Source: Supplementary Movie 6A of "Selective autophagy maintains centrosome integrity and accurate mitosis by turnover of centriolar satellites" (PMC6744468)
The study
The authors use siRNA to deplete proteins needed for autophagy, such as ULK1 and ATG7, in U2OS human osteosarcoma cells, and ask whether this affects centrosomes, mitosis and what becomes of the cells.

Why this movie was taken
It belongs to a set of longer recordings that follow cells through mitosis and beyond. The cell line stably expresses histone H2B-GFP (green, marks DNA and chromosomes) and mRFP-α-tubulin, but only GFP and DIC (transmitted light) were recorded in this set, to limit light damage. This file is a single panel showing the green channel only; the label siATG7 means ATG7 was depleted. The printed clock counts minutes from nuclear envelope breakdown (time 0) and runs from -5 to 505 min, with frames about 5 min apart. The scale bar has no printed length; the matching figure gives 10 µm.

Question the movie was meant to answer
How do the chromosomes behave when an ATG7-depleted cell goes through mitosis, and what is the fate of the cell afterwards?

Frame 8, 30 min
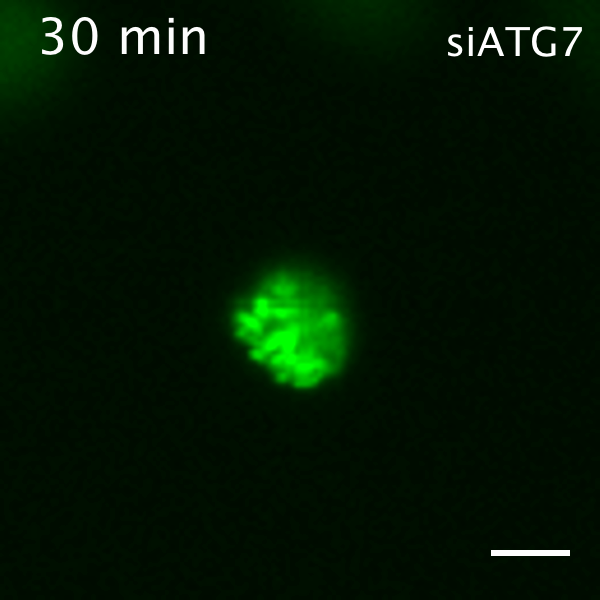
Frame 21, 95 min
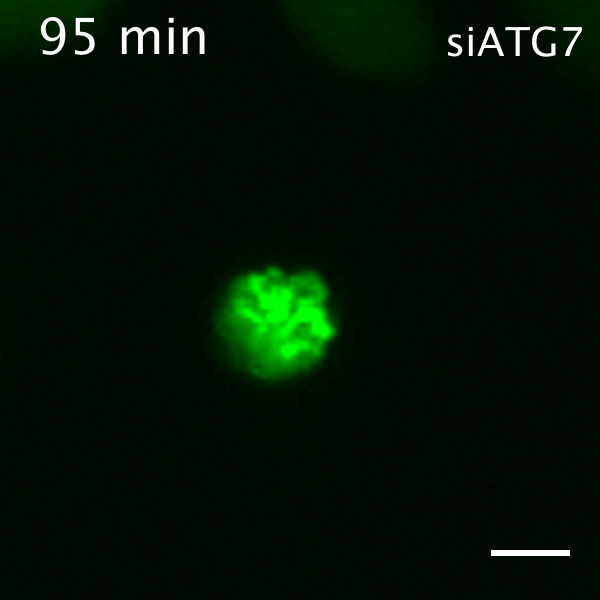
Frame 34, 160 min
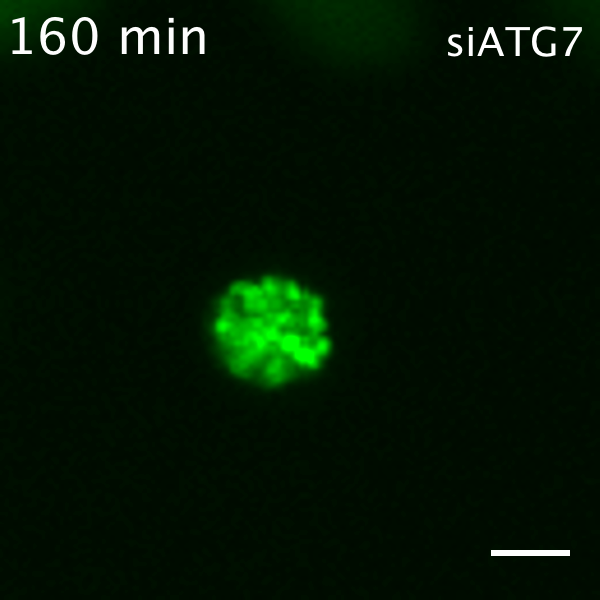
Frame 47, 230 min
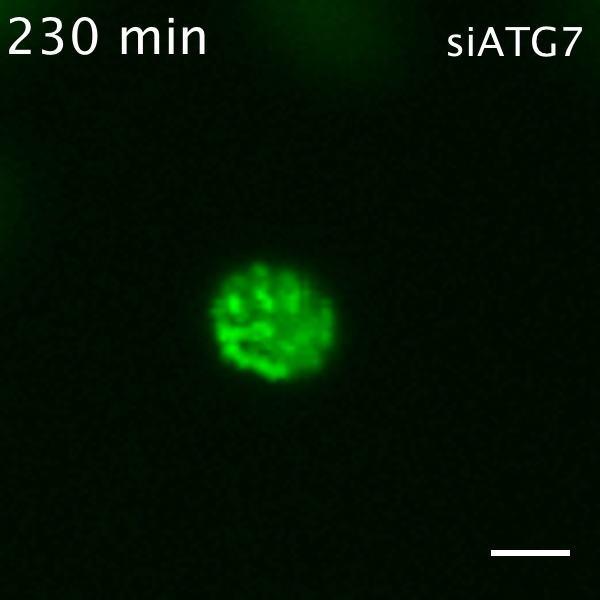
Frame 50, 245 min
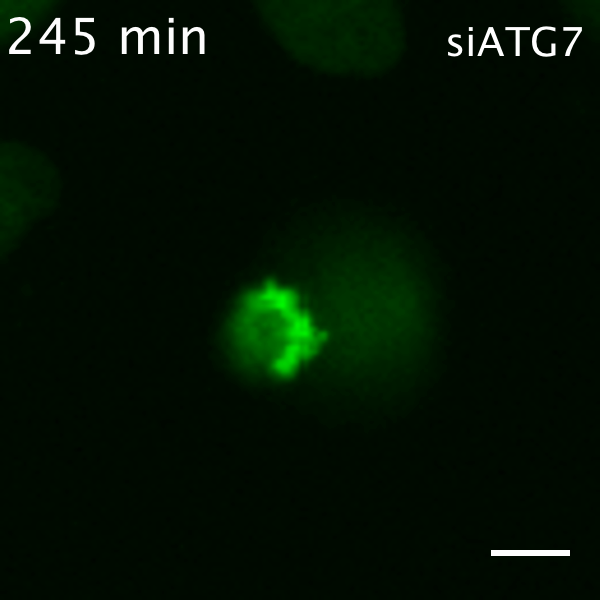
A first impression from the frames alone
The arrested mass behaves like a tilted metaphase plate whose tilt predicts the later anaphase axis. Seen: during the arrest, the part that blurs lies at either of two opposite ends of the mass, toward the side where the sister set later appears (20, 30, 80, 150, 230 min) or away from it (35, 50, 95, 110, 120 min), not at both ends in one sampled frame. The sharpest, densest chromatin often forms a band running roughly across that direction (20, 30, 110, 120 min). At 245-255 min the second set appears along roughly the same direction, out of focus. Established: a focal plane cutting a tilted disc gives a sharp band, and anaphase runs perpendicular to the plate. Inference: a tilted, mainly bipolar plate may have existed from about 20-30 min. The four hours would then be a metaphase-like arrest with a few bad attachments, or a failure to trigger anaphase, rather than global misalignment. This gives the open alignment question a geometric test. Tops that blur at 185-200 min fit less cleanly.

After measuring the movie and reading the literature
Tilted chromosome mass; late tilt misses division direction
In one ATG7-depleted cell held in mitosis for about four hours, the chromosome mass was tilted in depth and its two ends blurred in turn partly because the microscope focus alternates between frames; its direction roughly matched the later division until about 160 minutes but not in the last half hour before dividing.

The question is whether this ATG7-depleted cell, which looks like a shapeless ball of chromosomes for four hours, was holding a tilted metaphase plate whose tilt foretold the division. The test that matters most came out mixed: in the final half hour only 2 of 7 frames blur within 30 degrees of the division axis, about chance. The tests that would settle the shape, a z-stack and a tubulin channel, do not exist for this cell. Everything below is one cell.

The directional blur is real. Over 43 frames the sharp edge keeps to one axis near 55 degrees, and all ten frames checked from the first reader's list are right. What stills hide is that the recording alternates between two states every five minutes. Background changes in step and an adherent neighbour sharpens by about 4.5 pixels. The sharp side of the chromosome mass moves to the upper right in 31 of 41 such steps. Focus therefore contributes to the end-swapping, though not alone: only 9 of 15 even frames before 165 min are lower-left sharp, and three of the reader's frames break the rule.

That wobble gives a useful test. Shifting focus through a simulated ball or level disc barely moves sharpness sideways; tilted discs do so strongly. The sign also agrees: the upper-right end is sharp when focus is nearer the dish, so it is low, as expected if the spindle points up to the upper right, where the daughter set that emerged high appeared. That is one event, with even odds by luck. A flat daughter nucleus shows no shift, but the other shows a small one, so optical tilt is unlikely rather than excluded.

The stronger reading is not established. A tilted dome gives the same signal as a disc. About half of ATG7-depleted mitoses are multipolar or diffuse, and Movie 3A shows a Y-shaped plate. Agreement with the division axis, 33 degrees, holds in 23 of 29 frames up to 160 min, but all three measures sit 40 to 46 degrees away at 205 to 235 min. Whether the spindle turned or its direction was poorly defined cannot be told.

No other opened movie has a comparable view. The paper shows the blurred sister in Fig. 2a without discussing tilt. The nearest opened work finds rotating, tilted spindles with mitotic delay after BAG3 or p62 loss.

Seen: a fixed blur axis, alternating focus, late mismatch. Inferred: a tilted, roughly sheet-like mass, about 0.65. Untested: bipolarity, alignment, checkpoint state and any role of ATG7 in the tilt.

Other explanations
R1 Tilted dome or multi-armed mass on a fragmented-pole spindle (about 0.4 for the shape, compatible with tilt): a simulated 25-deg cap gives R 0.81 and 0.394 at 51 deg, same as a disc. About half of ATG7-depleted mitoses are multipolar or diffuse bipolar (Fig. 1e, Supp. Fig. 1G), and Movie 3A shows a Y-shaped plate. Against pure monopolarity: two sister sets at 245 min. R2 Focus alternation on a round mass alone (0.05): alternation is real, a ball gives no directional vector. R3 Field or optical tilt (0.07): left nucleus flat, right nucleus not. R4 True rocking that changes the tilt (0.15, as an addition): would explain the even-step exceptions, as would slow focus drift. R5 Late change: slow turning then swing back at anaphase, or near-level mass with ill-defined azimuth; not separable. The vector is nil at 165-195 min (0.014) but 0.096 at 74 deg, 7 of 7 steps, at 205-235 min, so the mass was not simply level at the end.

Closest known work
Nearest: PMC4619738 (passages opened): depletion of BAG3 (and HSPB8, p62) in HeLa delays mitosis with spindle z-rotation, rocking and chromosomes in different focal planes. Same: out-of-plane spindle geometry with delay after loss of a selective-autophagy factor. Differs: other genes, HeLa, spindles imaged and angles measured in many cells. PMC3688943 (passages opened): tilted spindles in circular microwells, slower checkpoint-dependent alignment; 9.8 deg mean tilt on 2D. Differs: geometry, no siATG7. PMC3149067 (passages opened): long bioriented arrest often ends in chromosome scattering; I measured no scattering here. PMC4536468 and PMC4169663 seen as abstracts only. Left as new: only one ATG7-depleted U2OS cell with a tilted mass whose direction is lost as a predictor before anaphase.

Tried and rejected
Texture-sharpness vector: similar axis but noisier, nothing in frames 35-48 (R 0.15, p 0.79). First neighbour focus score was weak, 0.025 +/- 0.016 and 0.039 +/- 0.011, replaced by edge width after the images showed a clear difference; edge width after frame 50 is not significant, -0.42 +/- 0.86. GFP sister detection at 235-240 min is halo. Phase outline after frame 53 breaks up. Absolute tilt not estimated: focus step unknown.

